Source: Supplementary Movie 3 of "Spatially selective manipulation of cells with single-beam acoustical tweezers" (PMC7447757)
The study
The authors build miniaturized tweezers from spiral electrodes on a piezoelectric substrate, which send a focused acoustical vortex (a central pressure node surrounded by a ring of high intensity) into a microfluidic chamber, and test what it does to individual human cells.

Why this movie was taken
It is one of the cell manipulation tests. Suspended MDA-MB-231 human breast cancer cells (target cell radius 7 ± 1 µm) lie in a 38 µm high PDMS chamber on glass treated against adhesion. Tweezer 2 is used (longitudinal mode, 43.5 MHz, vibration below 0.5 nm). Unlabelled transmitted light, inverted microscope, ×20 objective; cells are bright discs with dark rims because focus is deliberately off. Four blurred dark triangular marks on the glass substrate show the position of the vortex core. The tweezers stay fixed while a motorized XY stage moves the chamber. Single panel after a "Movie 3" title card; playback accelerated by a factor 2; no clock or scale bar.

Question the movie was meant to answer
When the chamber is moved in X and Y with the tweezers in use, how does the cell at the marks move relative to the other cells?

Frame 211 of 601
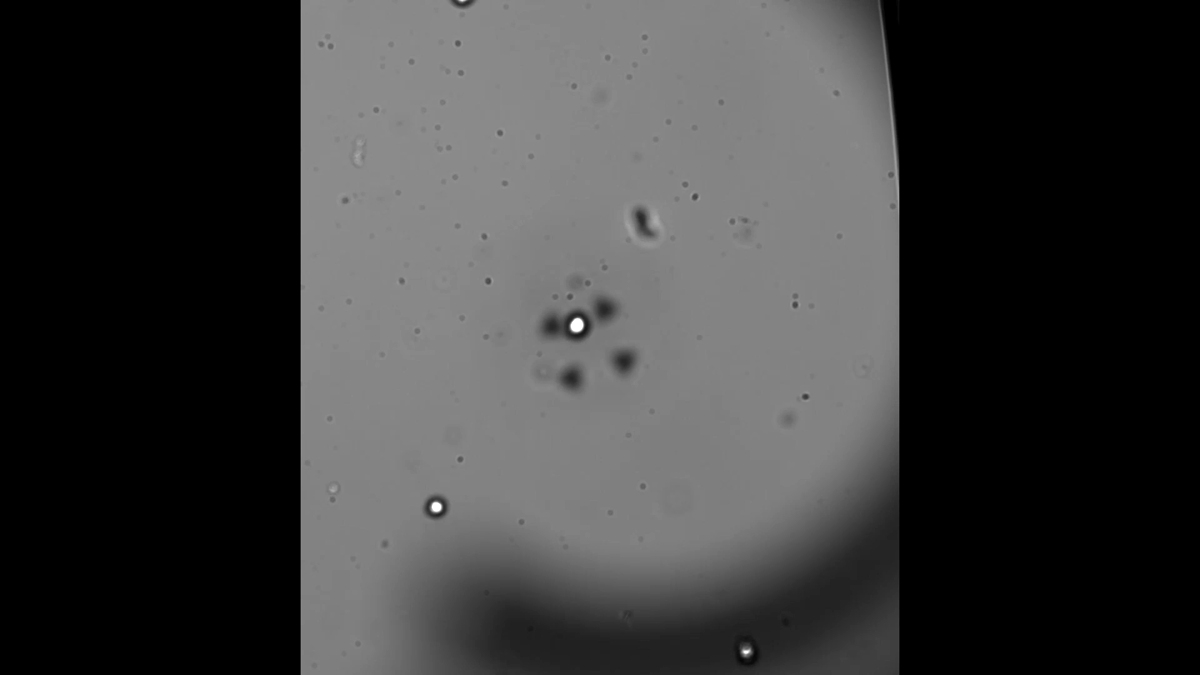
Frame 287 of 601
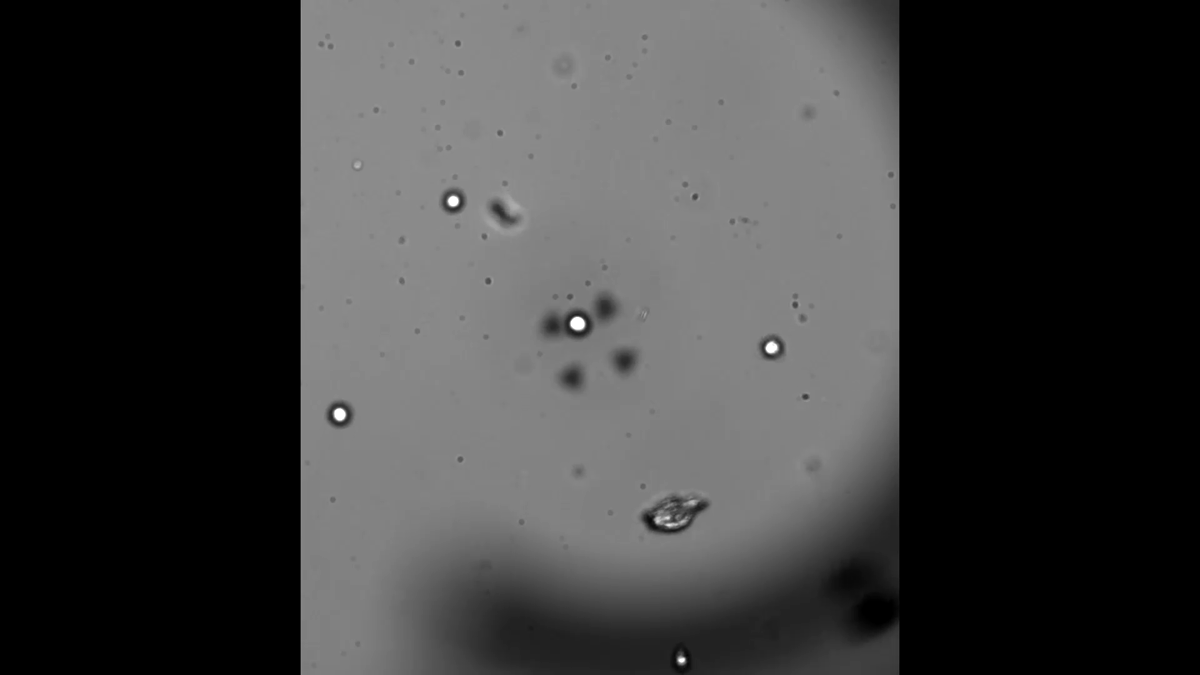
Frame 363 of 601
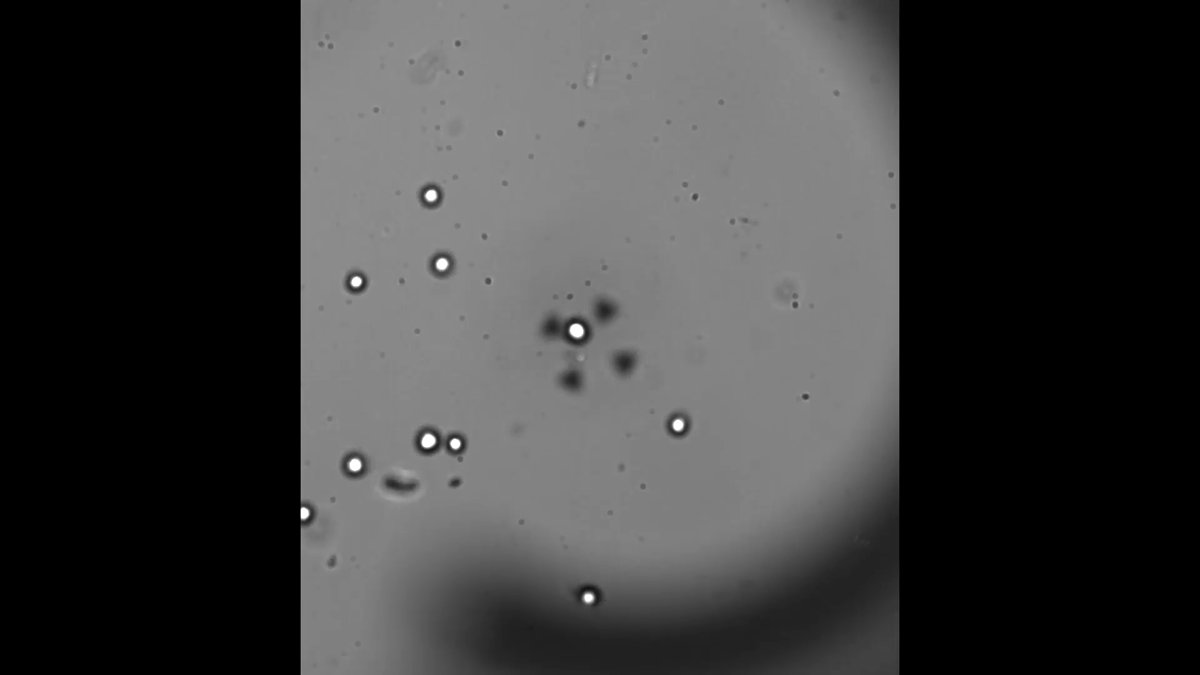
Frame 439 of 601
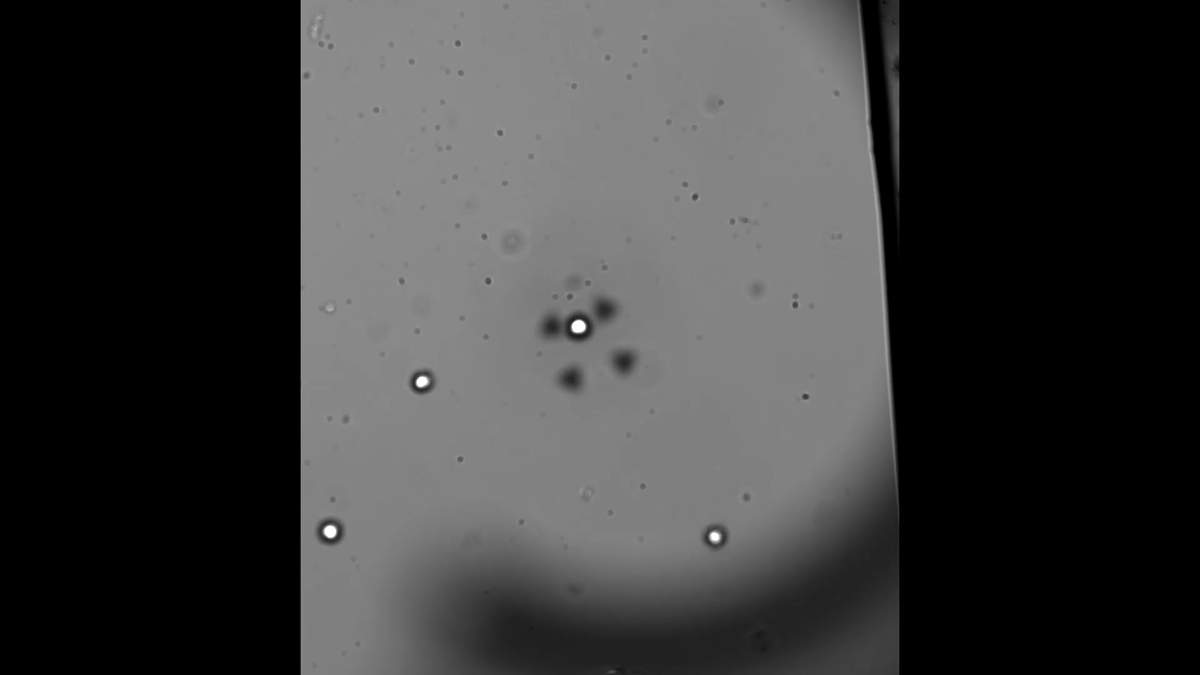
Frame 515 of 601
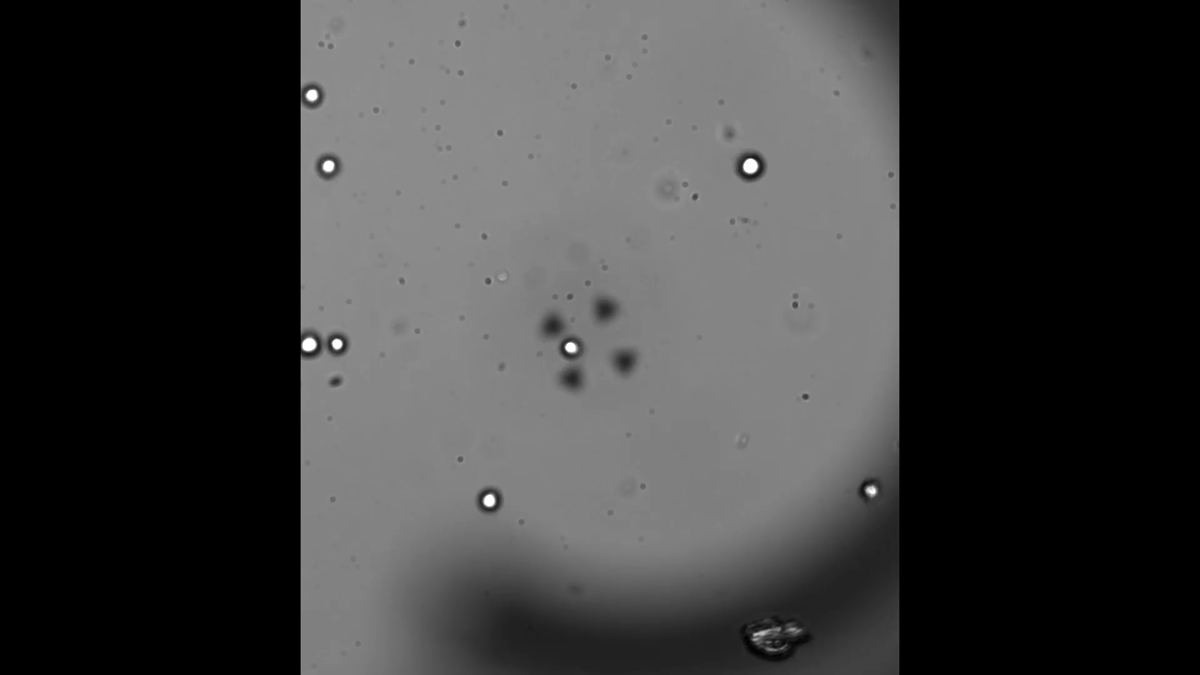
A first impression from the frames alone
A tiny bright particle is delayed while passing the trap but is not kept. Seen in frames: a small bright particle can be followed from about 242 and keeps a roughly steady offset from the free cell until 344. By 363 it has gone from one side of the held cell to the other, about one diameter away, and has fallen more than one cell diameter behind the free cell. The new offset then stays nearly unchanged along the flow through about 515. The notes give three and a half diameters as the closest pass by a free cell, so this smaller object tests the near field more closely. Established knowledge: radiation force on a particle much smaller than the wavelength scales with its volume, while drag scales with its radius, so small particles are held less strongly. Inference: the particle was briefly retained by the ring, caught in the wake of the held cell, or slowed by streaming, and then lost to drag.

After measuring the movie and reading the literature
Held cell drags a passing speck along
In one event, a tiny floating speck whose path crossed the image of the held cell fell about two cell diameters behind the moving chamber, and fluid dragged by the cell could explain this without the sound beam if both lay near the same wall.

The question was whether a tiny bright speck is delayed as it passes the held cell, and whether the sound trap does it. What cannot be tested comes first: there is no passage with the sound off, none without a held cell, no known particle size and no measured height. The cause is therefore inferred, from one speck in one movie.

The delay itself is real. After background subtraction the speck can be followed for about 300 frames except while the cell hides it. Against dots fixed to the chamber it moves with the chamber until about 30 pixels from the held cell. Its lag is 1.8 pixels at frame 353 and about 5 at frame 355. It is hidden for three sampled frames and reappears at 363 lagging 32-33 pixels. The lag ends near 36 pixels, roughly 30 micrometres or two cell diameters. An undelayed speck would have been visible further downstream at 363, and none was there.

Two details of the first account change. The speck's path crosses the cell image, 5-9 pixels off centre, rather than passing beside it. And it drifts slowly in the chamber before and after, as a floating particle does. The dark dot that shows almost no delay is probably stuck to a wall and is no flow control.

The explanation I favour is ordinary. Seen from the chamber, the held cell is a sphere pushed through still fluid; it carries fluid near its path and leaves it behind (Darwin drift, established knowledge). Computed slow flow around a 7 micrometre sphere in the 38 micrometre gap, with no acoustic force, matches the seven lags to within about two pixels, and still roughly does on a finer mesh. But the match is narrow: it needs cell and speck near the same wall, and fails with the cell at mid-gap, the position assumed in the paper's force estimate. A weak acoustic pull also fits and relaxes the height; a strong one fits badly. My pull left out the repulsive zone of Fig. 2f. Contact while hidden stays open.

The passages read do not mention the event; Fig. 3b, the figure of this experiment, removes other cells. No repeat was found in montages of Movies 2 and 6 or frame sheets of 4 and 5. Some free cells also shifted by amounts I did not explain, and a blurred object staying near the core was not tested.

Verdict: one real event; probably textbook fluid carry-along, of modest interest.

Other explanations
1. Acoustic retention by the vortex (about 0.15 as main cause or necessary helper). Adding an attraction peaking at 20 um: best chi2 6 at 0.1 of chamber speed (with speck higher, another fit at 9), 22 at 0.2, 62 at 0.3. So a weak pull is allowed and relaxes the height needed; a strong one is disfavoured. My term lacked the repulsive zone beyond about 40 um that Fig. 2f shows, so this is not a full acoustic test. The supplement shows force rising with radius up to 35 um.
2. Brief contact or sticking while hidden (about 0.12). For: the path crosses the cell image and three sampled frames are blind. Against: it left at once, and no adhesion is needed for the fit. Untested.
3. Streaming or swirl (about 0.05). For: a blurred dark object stays with the tweezers and appears at changing angles around the core. Against: no sideways kick of the speck beyond about 7 px. The peer-review reply says radiation pressure dominates streaming for trapped objects, which need not hold for a speck.
4. Two particles or a tracking artefact (<0.03): against, the identity check and direct centroids.
5. Dislodged wall-bound particle (<0.05): against, it drifted 17 px before the event.

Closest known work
PMC7447757 (opened, in part): nearest paper opened. Same device, and it treats the drag on a held sphere in this channel, i.e. the same flow; it does not treat what that flow does to bystanders. What is left as new is one example of a speck displaced about two cell diameters.
PMC6461452 (opened for keywords only): earlier acoustical tweezers by the same approach. Searching for streaming, drag, smaller particles and tracer returned only a reference-list passage.
PMC10723115 (not opened; abstract opening only): passive tracers scattered by swimmers. Related idea, but self-propelled bodies and no trap.
Darwin drift and tracer entrainment by a sphere in Stokes flow are textbook physics (established knowledge). My searches returned no paper measuring it behind a cell held in acoustic tweezers; the search covers only titles and abstracts of one collection.

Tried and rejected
- Wall-stuck then dislodged speck: suggested by 2-3 px stability over 319-351, rejected by the earlier drift.
- Reference from free cells only: drifts about 6 px; replaced by dots moving with the chamber. A first run returned NaN.
- Search for other free specks passing the core: other close passages were chamber-attached dots, free-cell rims or incomplete tracks. No second case.
- Cell and speck both at mid-height: predicts about 10 um of lag 14 um ahead, versus about 1.5 um seen at 15 um; finer mesh does not rescue it.
- Mesh check: refining raises chi2 modestly for the near-wall fits and moves the best scale and offset for the 7.5 um case, so the fitted heights are not measurements.
- Radial subtraction to see the hidden speck: failed for 357-361.
- Against a simple flow picture: some free cells also shift. One passing about 80 px below the core moved roughly 30 px in y between 319 and 345; noted, not explained.

